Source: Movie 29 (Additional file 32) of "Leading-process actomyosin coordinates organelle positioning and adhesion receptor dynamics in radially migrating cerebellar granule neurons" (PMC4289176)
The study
The authors film cultured mouse cerebellar granule neurons (from postnatal day 7 pups) migrating along glial fibres, and use drugs to test what myosin II motors and F-actin dynamics do in organelle positioning and cell contacts.

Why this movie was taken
It is the test of myosin II inhibition on JAM-C, a cell adhesion molecule. A migrating neuron expresses JAM-C-pHluorin (single channel, shown in grey), which fluoresces at neutral pH and so reports JAM-C at the cell surface. The cell is filmed first untreated, then after blebbistatin, a myosin II inhibitor, is added to the bath (100 µM in the movie caption, 50 µM in the figure legend). The exact frame of drug addition is not given; the legend says 18 to 50 min of migration before the drug and 28 min of imaging after it. Spinning disk confocal, one panel, 27 frames, about 2 min apart; printed clock (h:min:s) from 00:00:10 to 00:53:06. Scale bar 10 µm. The direction of migration is not labelled.

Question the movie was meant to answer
How do the JAM-C signal and the position of the cell body behave over time before and after blebbistatin?

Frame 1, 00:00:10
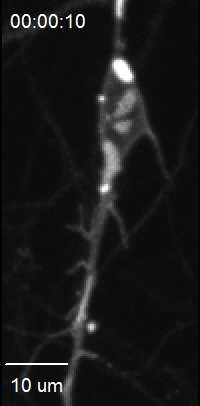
The system is a young cerebellar granule neuron, with a spindle-shaped cell body about 20 µm long drawn out into a process at each end. In these neurons, earlier work describes a two-stroke cycle: the centrosome and other organelles advance into the leading process, then the nucleus and cell body follow. Actomyosin is thought to supply much of the force, with the leading process itself a major site of myosin II activity (PMC5331215). That force needs adhesions that hold and then let go. JAM-C is an immunoglobulin-family adhesion receptor, and its pHluorin tag lights up at the neutral cell surface and is quenched in acidic vesicles.

At this point the cell should be untreated, and its JAM-C is unevenly spread. It is concentrated in a very bright patch at one pole of the soma, in plaques over the cell body and in a tapering patch at the other pole, and in a stripe along the longer, branched process. These are probably contacts with the glial fibre or neighbouring cells, although the partners are unlabelled and folded membrane could add brightness. The dim outline and fine side branches show surface JAM-C outside the clusters too. The branched process may be the leading one, but a single frame cannot show direction. Blebbistatin will test whether myosin II is needed to move the soma and remodel these clusters.

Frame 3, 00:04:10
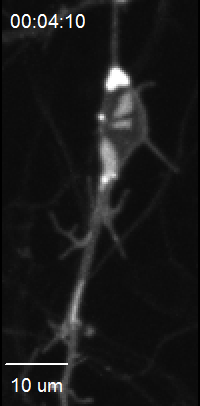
The untreated neuron probably begins a small step of its cell body toward the branched process. Its rear shortens over 4 min: the JAM-C cap and the side corner of the soma each shift about 1.5 µm that way, while the JAM-C patch at the opposite pole and the stripe in the process keep roughly their places. Because the stripe stays put, stage drift is an unlikely cause. The soma therefore compacts against a held front, which makes the branched process the likelier leading one. Actomyosin contraction behind the nucleus could push it, but pulling from ahead would look similar.

The JAM-C contacts deform rather than vanish: the cap changes from an oval to a wedge and one soma plaque flattens into a bar, as if reshaped by the moving cell. The cap is saturated, so its JAM-C content cannot be compared. Fine side branches extend and retract within 2 min, probably through actin turnover. A small JAM-C spot slides about 3 µm along the soma edge, farther than the soma itself.

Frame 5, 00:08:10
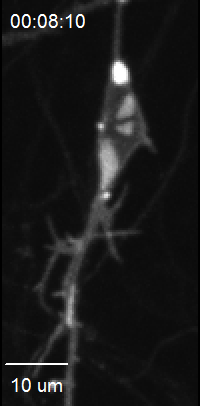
The neuron's cell body now stretches instead of advancing. The JAM-C cap at the rear slips back about 1 µm, mostly in the first 2 min, while the bright spot at the front of the soma moves about 2.5 µm into the branched process, mostly in the second 2 min. The plaques over the soma and its side corner shift little, so the earlier rear shortening looks like a partly reversed compaction rather than the start of a sustained step.

A front pulled forward while the rear stays attached would lengthen the soma this way; relaxing rear contraction could add to it, but myosin is not visible. The stripe in the process nearly holds its place, so part of the adhesion is stable while the soma contacts keep reshaping: the cap narrows to an oval and the bar-like plaque becomes a wedge. The long side protrusion retracts from about 7 to 2 µm while branches on the process extend, probably through local actin turnover.

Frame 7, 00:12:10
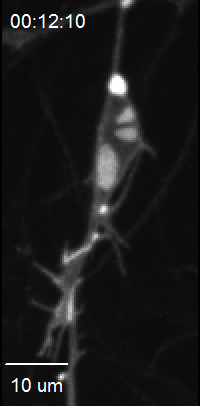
The neuron draws its rear forward again. The JAM-C cap advances about 2 µm toward the branched process in two steps of about 1 µm, while the plaques nearer the front and the side corner move less than 1 µm. The rear of the soma therefore compacts, more than undoing the earlier slip, so the cell body is inching in bouts. Actomyosin contraction behind the nucleus would fit, as would pulling from ahead.

The JAM-C contacts remodel unevenly. The rearmost soma plaque shrinks as its neighbour broadens, and the soma-edge spot disperses, is internalised or leaves focus by 00:10:10. The spot at the front stays put, then moves about 2 µm ahead, detaching from the large plaque.

By 00:12:10 a narrow JAM-C band about 6 µm long crosses the near part of the process. Appearing within 2 min, it is probably a new contact or folded membrane gathering existing JAM-C. The stripe beyond shortens slightly but stays anchored.

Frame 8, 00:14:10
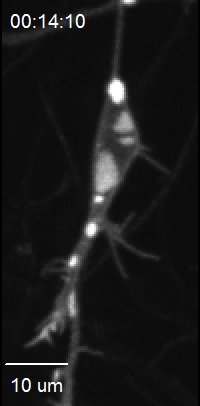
The neuron gathers the JAM-C of its leading process into compact clusters while the soma keeps inching forward. The narrow band across the near part of the process is gone; two very bright puncta about 6 µm apart now lie close to its former ends. Existing surface JAM-C probably condensed within 2 min as the membrane narrowed, with JAM-C binding or actin pulling the receptors together. Delivery of new JAM-C could also contribute, and saturation prevents a count. The band was therefore transient, not a lasting new contact.

The rear cap and both rear plaques advance about 1 µm, and the rearmost-but-one plaque shrinks to a thin bar. The front spot slips back about 1.5 µm toward the large plaque, undoing most of its earlier advance, so the soma compacts from both ends. This fits contraction, though myosin is unseen. The stripe still holds nearly in place. The side-corner protrusion extends from about 3 to 6 µm, while branches on the process reorganise, probably by actin turnover.

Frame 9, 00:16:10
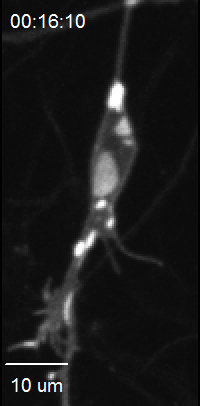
The neuron, probably still untreated, keeps compacting its rear while redistributing JAM-C at the front. The cap and the plaque beside it advance about 0.7 µm and the cap elongates, whereas the large front plaque moves less. The thin plaque bar nearly disappears, so this contact is probably dissolving or being internalised, though a focus change could also dim it.

In the leading process, the two separate puncta give way to a bright bar about 4 µm long between their old positions, and another spot appears beside the base of the side branches. The clusters probably slid together and partly split, carried by actin flow or membrane folding; 2 min sampling cannot trace each one. The base of the process also widens, perhaps as cytoplasm enters ahead of the soma.

The stripe shifts slightly but persists. The side-corner protrusion retracts almost fully, while the branch beside the stripe spreads and its tip extends about 2.5 µm, so protrusion seems to favour the leading side.

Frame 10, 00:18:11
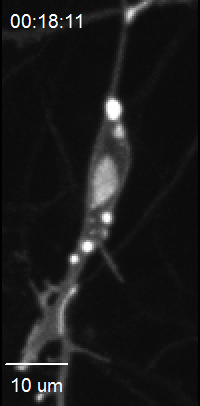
The neuron makes its clearest forward shift so far, with rear and middle of the soma moving together. The JAM-C cap advances about 2 µm, the plaque beside it about 1 µm, and the large plaque's front edge about 2 µm. The trailing process meets a crossing fibre at its far end, and that junction shifts about 2 µm too, so the process seems towed rather than stretched. JAM-C brightens at this junction and along one arm of the crossing fibre, probably as a rear contact gathers receptor; part of it lies beyond the field. Rear contraction or pulling from ahead could drive the shift; the drug is probably still absent, since 28 min of later imaging would place its addition near 00:25.

JAM-C contacts shrink and round up at the soma rear: the cap turns compact, its neighbouring plaque loses area and the thin bar nearly vanishes. In the leading process, the bright bar becomes two round puncta, favouring reversible clustering. The stripe, by contrast, lengthens from about 4.5 to 7 µm, probably enlarging the front contact. Beside it, the spread branch becomes a broad lobe, while one branch near the soma disappears, so protrusion concentrates farther forward.

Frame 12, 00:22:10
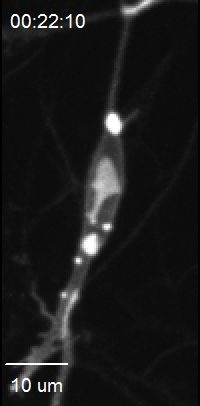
The neuron's rear keeps advancing while its front contacts hold, so the soma compacts. The JAM-C cap moves about 2 µm toward the branched process, mostly in the first 2 min, while the large plaque's rear edge hardly moves. The trailing process lengthens by about 3 µm as its far junction shifts slightly backward, so it now stretches instead of being towed as in the last interval. Rear contraction or pulling from ahead fits, probably still before the drug.

JAM-C concentrates at the two ends. The plaque beside the cap fades and is gone by 00:22:10, perhaps absorbed into the cap or internalised. At the soma front, one punctum stays put but enlarges from about 2 to 3 µm as the faint spots beside it vanish and neighbouring puncta shrink, suggesting coalescence. The large plaque sends a narrow tail about 2 µm forward.

A bright JAM-C patch beside the stripe appears at 00:20:11 and has gone 2 min later, while the stripe persists. The protrusion at the soma front retracts, and a short one appears beside the cap.

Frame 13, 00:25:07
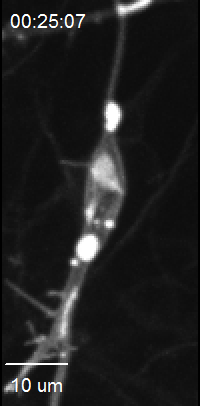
The neuron has very probably just met blebbistatin, and its rear stops advancing and slips back. Cell-free background brightens by about a quarter between 00:22:10 and 00:25:07. Blebbistatin is itself fluorescent (PMC4886532), and the same study's Cadm3 movie with blebbistatin shows a similar jump, whereas its JAM-C movie with jasplakinolide does not. Exactly 28 min of movie also remain. The JAM-C cap elongates from about 3.5 to 5 µm, its trailing edge retreating about 1.6 µm, while the large plaque shifts back about 1 µm and the side corner holds. Losing myosin II force, from ahead or behind, would fit, but a similar slip occurred at 00:08:10, and adding medium could disturb position or focus.

JAM-C keeps concentrating at the soma front, where the dominant cluster nearly doubles in area, from about 8 to 15 µm². The whole cell brightens too, so part of this may be drug fluorescence or focus. The large plaque's tail breaks up, leaving a separate bright spot. Remodelling therefore has not visibly stopped.

The stripe persists. The protrusion beside the cap disappears, a roughly 4 µm one grows from the soma side, and thin branches extend near the stripe, so actin-based protrusion continues.

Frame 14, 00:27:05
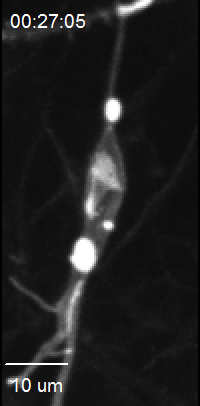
The neuron's rear slips back again while JAM-C spreads further at the soma front. The JAM-C cap shortens from about 5 to 4 µm and its centre moves about 1 µm backward; the side corner follows, but the large plaque holds. The trailing process shortens toward its far junction, consistent with recoil under tension once contraction weakens. Two consecutive slips fit early myosin II inhibition, with the drug now very probably present, but still resemble ordinary fluctuation.

The front cluster grows from about 3.6 by 4.5 to 4.1 by 5.8 µm, moving about 1 µm forward. It overruns its small neighbouring punctum, which remains as a bump on its edge, so the two touch or overlap and need not have fused. Background light no longer rises, so this growth is not just drug fluorescence, though saturation hides how much JAM-C is added. The stripe persists but slides about 1 µm toward the soma, so this contact is less fixed than before.

The soma-side protrusion and most fine branches near the stripe retract, and the lobe there collapses into slender processes. Altered actin turnover could explain this, but earlier branches were also short-lived.

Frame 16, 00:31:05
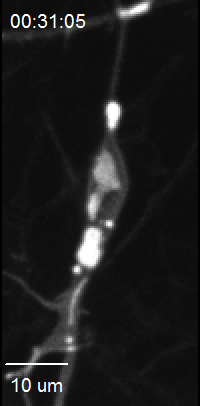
The neuron's rear no longer slips, and its front JAM-C cluster spreads back toward the soma, with blebbistatin very probably present. The cluster's near edge moves about 2 µm toward the soma and its far edge only about 0.6 µm, all in the first 2 min, so the patch lengthens to nearly 7 µm. The rear cap creeps forward about 0.6 µm and the large plaque holds. This weakens the reading of the two rear slips as sustained recoil from lost contraction. Surface JAM-C may be flowing rearward as forward actin flow fails, or residual contraction may still draw the ends together.

JAM-C contacts still remodel, but less from image to image, and the front cluster's growth levels off by 00:29:05 at about 21 µm². A punctum of about 1 µm stands clear of its shoulder. The plaque bar beside it rounds up. The stripe stays anchored but thins and dims more than the large plaque does.

Protrusion continues: a side branch extends at least 1.5 µm, thin membrane webs widen between branches and process, and short spikes appear opposite, consistent with actin assembly that does not need full myosin II activity.

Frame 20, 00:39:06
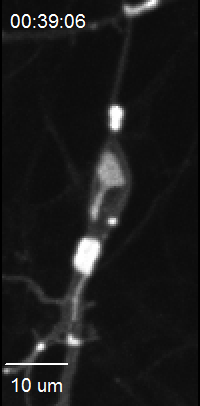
With blebbistatin very probably present for about 14 min, the neuron's cell body has nearly stalled and its JAM-C pattern is slowing down. Over 8 min the rear cap creeps forward only about 0.5 µm and the large soma plaque stays put, whereas earlier bouts carried the cap about 2 µm in 4 min or less. From one image to the next the clustered JAM-C now overlaps itself by about 70-75%, against about 50% before the drug. Both fit a need for myosin II, in moving the soma and in remodelling contacts, although the cell paused before the drug too.

Local changes continue. The front cluster's near edge moves about 2 µm into the leading process, mostly between 00:35:06 and 00:37:06, opening a gap ahead of the soma; its far edge barely moves, so the cluster shortens more than it travels. Its satellite punctum rejoins it by 00:35:06. The large plaque and the separate bar link into one tapered sheet by 00:33:06.

Two puncta beyond the stripe merge, and a bright spot forms on the side branch, so JAM-C clustering tolerates the drug. The stripe stays in place but its far tip fades by about 1 µm, and nearby membrane webs narrow.

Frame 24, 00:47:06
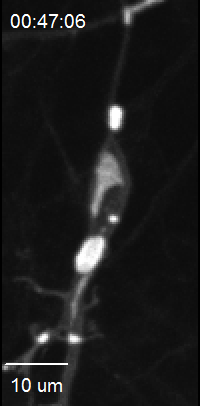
With blebbistatin very probably present for about 22 min, the neuron's cell body is essentially arrested. The rear JAM-C cap, the large plaque and the soma outline hold within about 0.5 µm over 8 min, strengthening the case that soma advance needs myosin II, although there is no vehicle control here.

JAM-C contacts are quieter still, overlapping themselves by about 75-80% between images, and what changes does so in place. The front cluster slips about 1 µm toward the soma by 00:43:06, then returns, changing from a block to a tilted oval at nearly constant area. Its previous forward shift therefore did not continue. The tapered sheet of plaque and bar keeps its form, and the side-branch punctum moves just over 1 µm toward the main process. At the far end of the trailing process, JAM-C extends about 1 µm from the crossing fibre onto the process. The stripe persists, but its far end keeps fading, more than the plaque does, so this contact is probably weakening slowly.

Actin-based protrusion continues at a lower pace: a thin branch grows from about 2 to 6 µm by 00:43:06, then partly retracts, while the opposite branch withdraws by about 2 µm.

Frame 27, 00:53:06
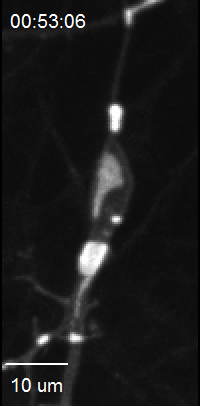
The neuron's cell body stays arrested to the end of the movie, very probably about 28 min into blebbistatin, and its JAM-C contacts are now almost frozen. The large JAM-C plaque, the rear cap's centre and the far trailing junction all hold within about 0.5 µm over 6 min. Before the drug, the cap advanced about 2 µm in several intervals of 4 min or less, so the sustained halt fits a need for myosin II in soma advance. Clustered JAM-C overlaps itself by about 80-85% from image to image, against about 50% before the drug, so contact turnover has slowed along with the soma. Without a washout or vehicle control, a long natural pause cannot be excluded.

JAM-C stays clustered at the cell surface, so inhibition has not caused wholesale internalisation of these patches, although saturation could hide partial loss. The front cluster's rear edge flattens and moves just under 1 µm into the leading process by 00:51:05, bringing the cluster against the near end of the stripe. The cap develops a slight waist. The stripe persists but is about a quarter dimmer than at 00:31:05, roughly twice the loss of the large plaque. Both distal puncta remain.

The fine branches change little, apart from a short spike near the side-branch punctum, so limited protrusion continues without moving the cell.

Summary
A granule neuron advances by moving its cell body along a leading process while adhesions hold and release. In current models, actomyosin supplies much of the force, with strong myosin II activity in the leading process (PMC5331215). Here, from 00:00:10 to 00:22:10, the rear JAM-C cap advanced about 8 µm toward the branched process. It moved in bouts, with a small slip at 00:04-00:08, while a JAM-C stripe in that process nearly held its place. This makes the branched process the leading one and argues against stage drift. Meanwhile the rear soma plaques disappeared (by 00:22:10), and JAM-C gathered at the soma front and, from 00:18:11, at the trailing process's far junction. Blebbistatin very probably entered between 00:22:10 and 00:25:07, when background light jumped. The rear cap slipped back about 2 µm by 00:27:05, recovered about half of that, and the cell body then hardly moved through 00:53:06. The front cluster, about 8 µm² at 00:22:10, grew to about 21 µm² by 00:29:05, then stayed near 18-21 µm². JAM-C patterns changed less and less, while fine branches still extended and retracted at a slower pace.

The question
The movie answers it for one cell. Before the drug, the cell body advanced in bouts and its JAM-C contacts dissolved, split and merged, successive images overlapping by only about half (00:00:10, 00:12:10, 00:22:10). After the drug, net soma advance stopped and JAM-C remodelling slowed progressively, with overlap rising to about 75% by 00:39:06 and 85% at the end, while bright JAM-C stayed at the cap and front cluster (00:31:05, 00:53:06). This fits a need for myosin II in soma advance and in contact turnover, and shows that inhibition did not disperse the main clusters; the stripe faded only partly. In the same study, a Cadm3-labelled neuron and a nucleus- and Golgi-labelled neuron also slowed or stalled in blebbistatin. The limits are one cell here, drug timing read from background light, saturation, and no vehicle control or washout. An untreated JAM-C neuron in the same study advanced only about 1 µm in its last 15 min, so pauses occur. Imaging below 500 nm with blebbistatin can damage cells and degrade the drug (PMC4886532), and pHluorin needs blue excitation, so photodamage could add to the halt.

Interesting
1. JAM-C forms both travelling and fixed patches. The cap moved with the soma, while the stripe stayed nearly still. The cap may slide along its partner and the stripe may be anchored. The motion is clear; the anchoring is a guess. Labelling glial and neighbouring membranes and photobleaching each patch would test it.

2. JAM-C left the rear soma plaques and gathered at the poles, and the front cluster grew fastest in the first minutes of the drug before its area levelled off. Inhibition may first stop contacts from being dismantled, so receptor piles up, and then supply also stalls. I am fairly sure of the time course, not of the cause, since drug fluorescence and saturation affect brightness. Photoconvertible surface JAM-C, dynamin inhibition and unsaturated imaging with a non-fluorescent blebbistatin derivative would separate these.

3. The trailing process lengthened from about 12 to 16 µm between 00:12:10 and 00:22:10, then shortened to about 13-14 µm by 00:53:06, partly because the JAM-C at its far junction spread toward the soma. That junction collected JAM-C from 00:18:11, so it may be an adhesion whose tension resists advance; confidence is low. Laser cutting the process before and after blebbistatin, and measuring recoil, would test this.

